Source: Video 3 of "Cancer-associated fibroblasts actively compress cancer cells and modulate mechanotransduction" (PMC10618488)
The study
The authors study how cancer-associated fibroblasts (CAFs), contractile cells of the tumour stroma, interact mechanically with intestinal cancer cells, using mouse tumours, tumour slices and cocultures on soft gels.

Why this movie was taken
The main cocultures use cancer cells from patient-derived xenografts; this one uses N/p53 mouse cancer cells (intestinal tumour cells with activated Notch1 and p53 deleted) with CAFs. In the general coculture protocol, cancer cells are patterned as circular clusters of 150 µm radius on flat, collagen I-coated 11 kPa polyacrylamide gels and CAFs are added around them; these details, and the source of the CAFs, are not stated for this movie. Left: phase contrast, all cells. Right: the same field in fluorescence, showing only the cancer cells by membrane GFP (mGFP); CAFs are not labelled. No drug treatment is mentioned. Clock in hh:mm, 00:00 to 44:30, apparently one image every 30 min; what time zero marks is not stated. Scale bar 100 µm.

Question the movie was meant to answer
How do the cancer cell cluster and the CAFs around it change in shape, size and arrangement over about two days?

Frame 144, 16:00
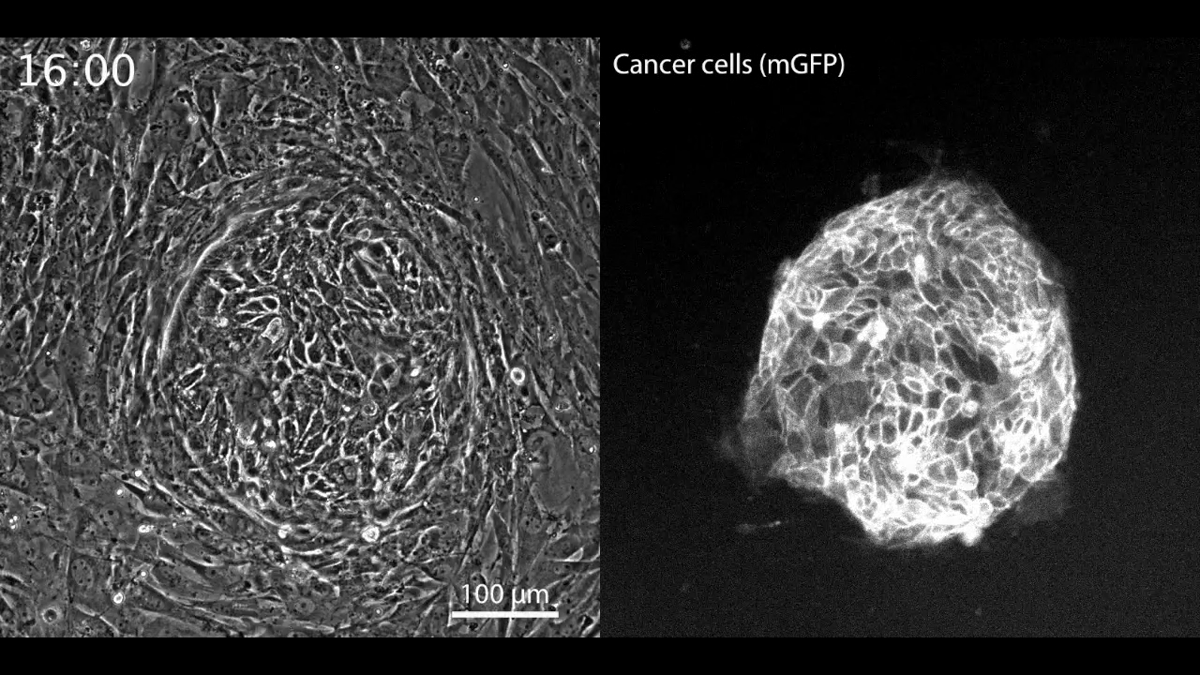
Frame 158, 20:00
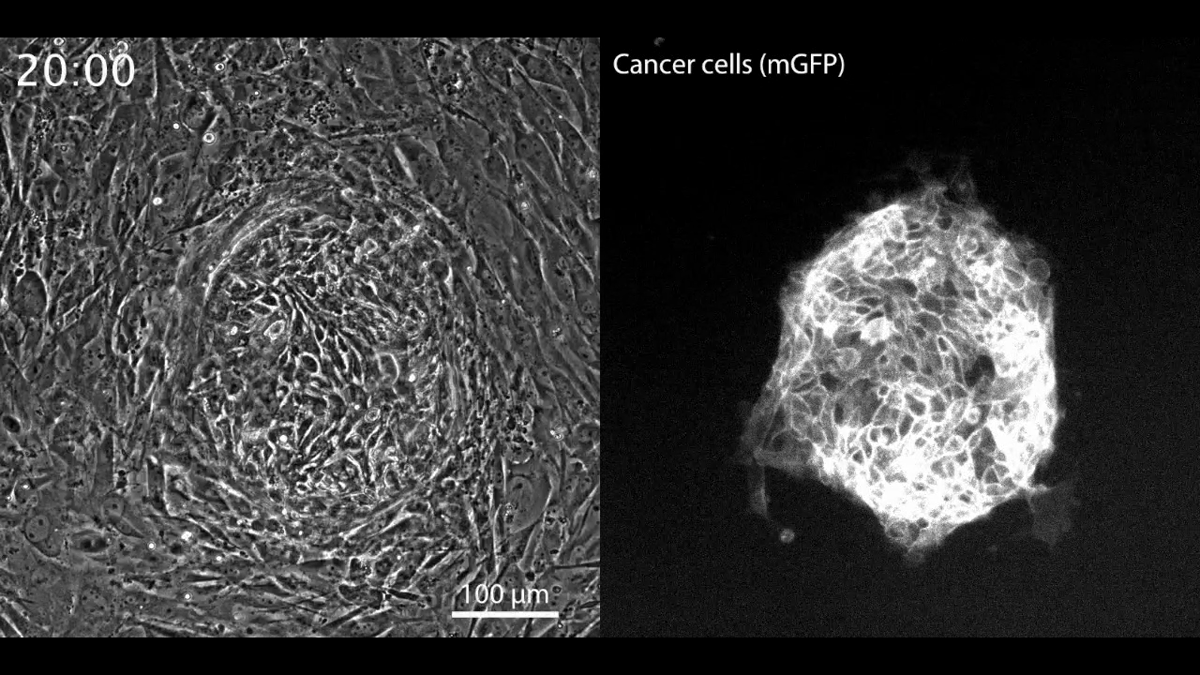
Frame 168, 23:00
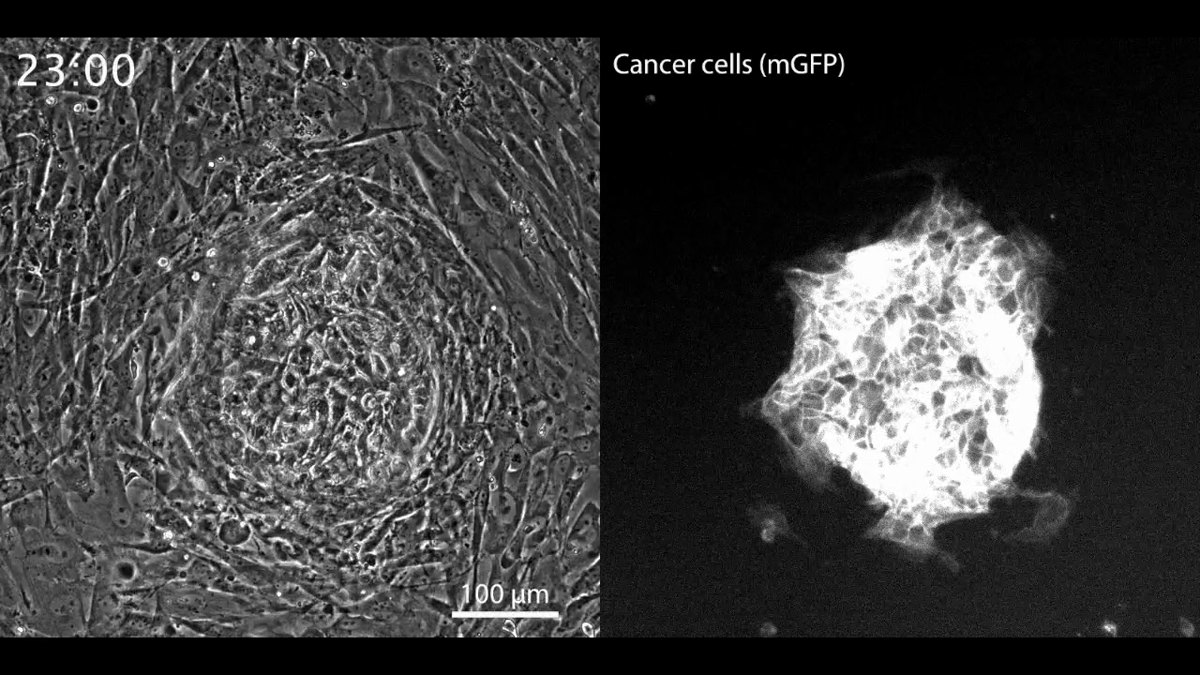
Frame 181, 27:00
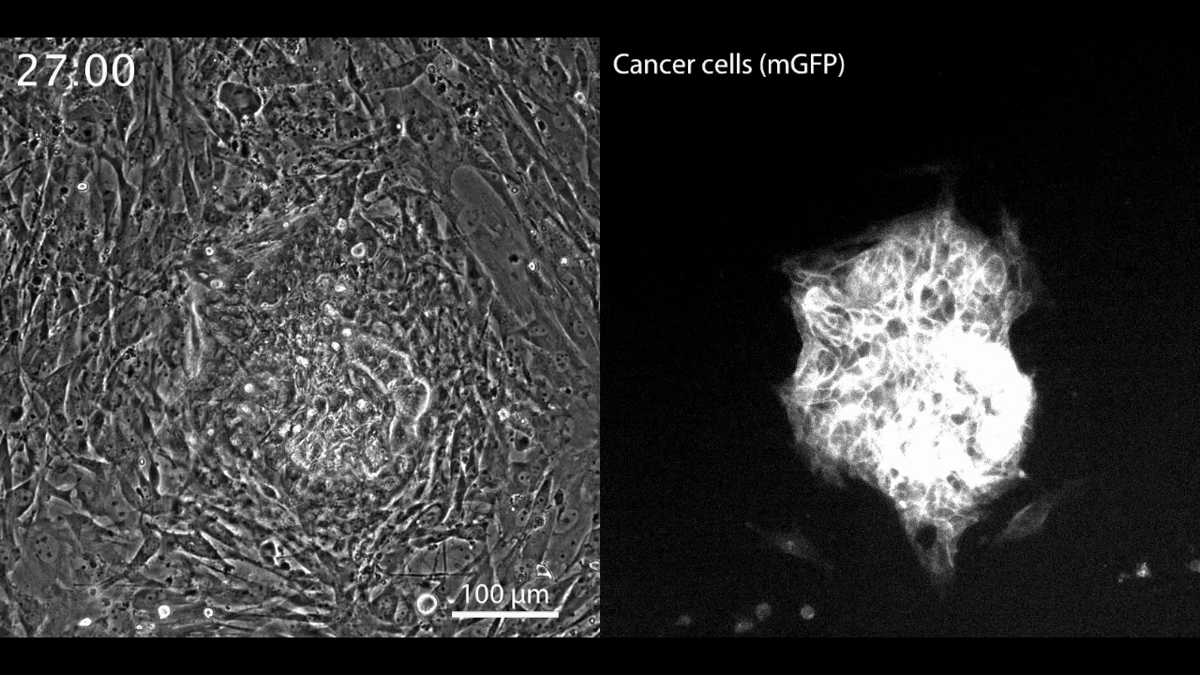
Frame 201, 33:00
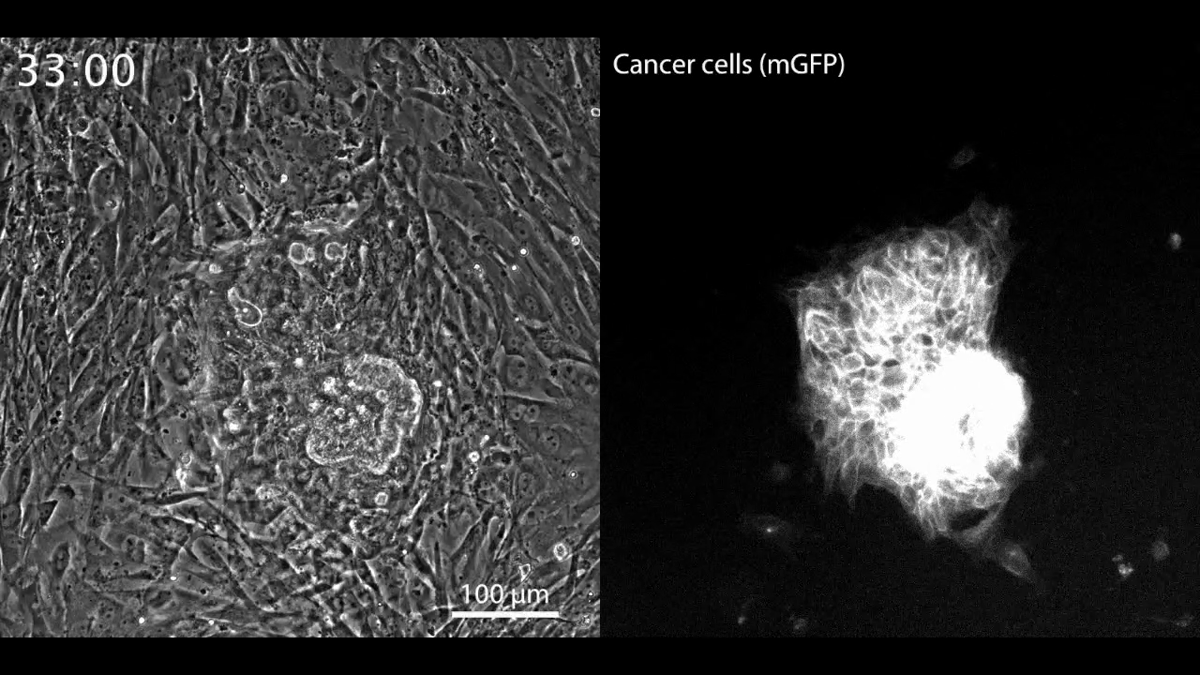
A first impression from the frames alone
Several dense regions appear, but only the lower-right one survives: possible competition between mounds. Seen: around 21:00-24:00 mGFP saturates along the upper-left rim as well as on the right and lower side. By 26:30-29:00 the upper-left rim is again resolved into separate cell outlines, while the lower-right mass becomes fully saturated and rounds up. Inference: the cluster may start several piles, with one growing as the other respreads, as in coarsening of a dewetting layer, or CAF grip may be released on the upper-left side. The general dimming from about 26:00 explains part of the change, but not the opposite behaviour of the two regions once the saturated mound is considered. This would mean bud position is selected late and not simply fixed at the start.

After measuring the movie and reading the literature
Crowded upper-left cancer cell rim fades, mound survives
In one cancer cell cluster, a bright, crowded upper-left rim moves inward and then dims, mostly without joining the mound that survives at the lower right; a fibroblast ring closing off-centre is the likeliest cause, but this was not directly tested.

The first reader saw several crowded, bright regions, of which only the lower-right one survived, and proposed competing mounds or release of CAF grip. The sight is confirmed in this one cluster; the cause is not settled.

First, what could not be tested or failed. CAFs are unlabelled and mGFP clips, so neither ring position nor height during the fade was measured. My phase-contrast tracking of the presumed ring edge agrees with the bright band only until about 16-21 h, depending on direction, and disagrees afterwards. I also expected the upper-left band to flow into the mound; tracking does not support that. From 23 h to 30 h, only 21% of 435 tracked points end in the mound, against 95% of 265 control points on the right and lower right.

What is seen: from about 20 h mGFP saturates along the upper-left rim as well as right and bottom, and by 28 h the upper left is again resolved into cells. The saturated fraction of a fixed upper-left zone goes from 0.15 at 20 h to 0.67 at 23 h and 0.04 at 28 h, while the mound core stays at 0.75 or more from 23 h. A background drop at frames 178-183 exaggerates the fade, but the loss starts earlier, and tracked upper-left points dim (233 to 193) while control points brighten (237 to 249). Brightness ranks show the band moving inward between 20 and 23 h in 3 of 3 directions, faster than the cells around it.

The likeliest account is the paper's own ring, closing off-centre: cells crowd just inside its edge, then most are left outside and thin out. The authors report ring sliding, multilayering and a bud, and Supplementary Fig. 5a appears to outline an off-centre ring on this very cluster. Off-centre closure or mounds with cells left outside also appear in 3 of 4 other movies opened; fibronectin-depleted CAFs, in one panel, make neither ring nor mound. That CAFs overran these cells is inference. Slipping of CAF grip at upper left remains possible: an outer phase line persists there, though I found no outward recoil. Competing mounds are less likely, since little material is transferred. Late choice of bud position is not shown.

The paper, in the passages and figures I read, does not discuss the transient rim or what sets the bud's place; its model is radially symmetric. Figure and movie clocks seem to differ about twofold. Labelled CAFs with height maps in many clusters would decide.

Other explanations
(1) CAF grip slips or is released at upper left and the crowded rim relaxes: about 20%. For: an outer phase line remains near 160 px at NW while an inner arc fades by frames 175-178, and NW points dim outside the mound. Against: no outward recoil in the flow medians, and cluster area does not re-expand (73802 px at frame 171, 59430 at 183, 57812 at 191), though the area threshold is affected by the background drop.
(2) Competing mounds, coarsening as in dewetting: about 12%. For: separate patches, one survives, the other dims. Against: only 21% of NW points reach the mound, so little transfer is seen; a contracting ring is present, so surface-driven coarsening is not needed. Coarsening with respreading but no direct transfer is not excluded.
(3) Display, focus or black-level change alone: about 5%. For: timing at frames 178-183. Against: NW falls earlier, and tracked control points brighten while NW points dim.
Late choice of bud position is not shown: S and E sectors were brighter than NW at 11 h (148, 142, 114), but NW then exceeded SE, so neither early nor late choice is settled.

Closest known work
Nearest opened paper: PMC10618488 (source). Same: ring sliding, compression, multilayering, single bud, and an off-centre ring drawn in Supplementary Fig. 5a. Left as new: a crowded rim patch that moves inward then dims, mostly outside the final bud, in one cluster.
PMC6590889 (opened, passages only): fibroblasts speed aggregation and coalescence of breast cancer aggregates in Matrigel; no ring, 3D setting.
PMC11908352 and PMC12442610 (not opened; search openings only): active wetting of epithelial or breast cancer tissue; leads for the dewetting idea.
Six searches found no description of a transient pile under a closing CAF ring; this is a limited search of titles and abstracts.

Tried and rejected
The idea that the NW band flows into the mound: rejected by tracking, 21% of 435 points from 23 h, and 6-25% for starts at 20-25 h.
Fixed-threshold kymograph: edge jumped 82 to 123 px at frames 178-179, at the onset of the background drop; replaced by ranks.
Rank peaks searched only beyond 90 px hid later inward positions and a pre-existing spot; redone over the full range.
The first ridge tracker hit its 12 px/h limit; the looser rerun disagreed with it on the phase line at 110 and 120 degrees, so late phase tracks are not used.
Mound radius was measured from a point inside the mound but off its 30 h centroid, so radii are relative.
The Video 2 z-section shows a tall region at one end that broadens rather than vanishes; too blurred to count piles. First script failed on a missing module.

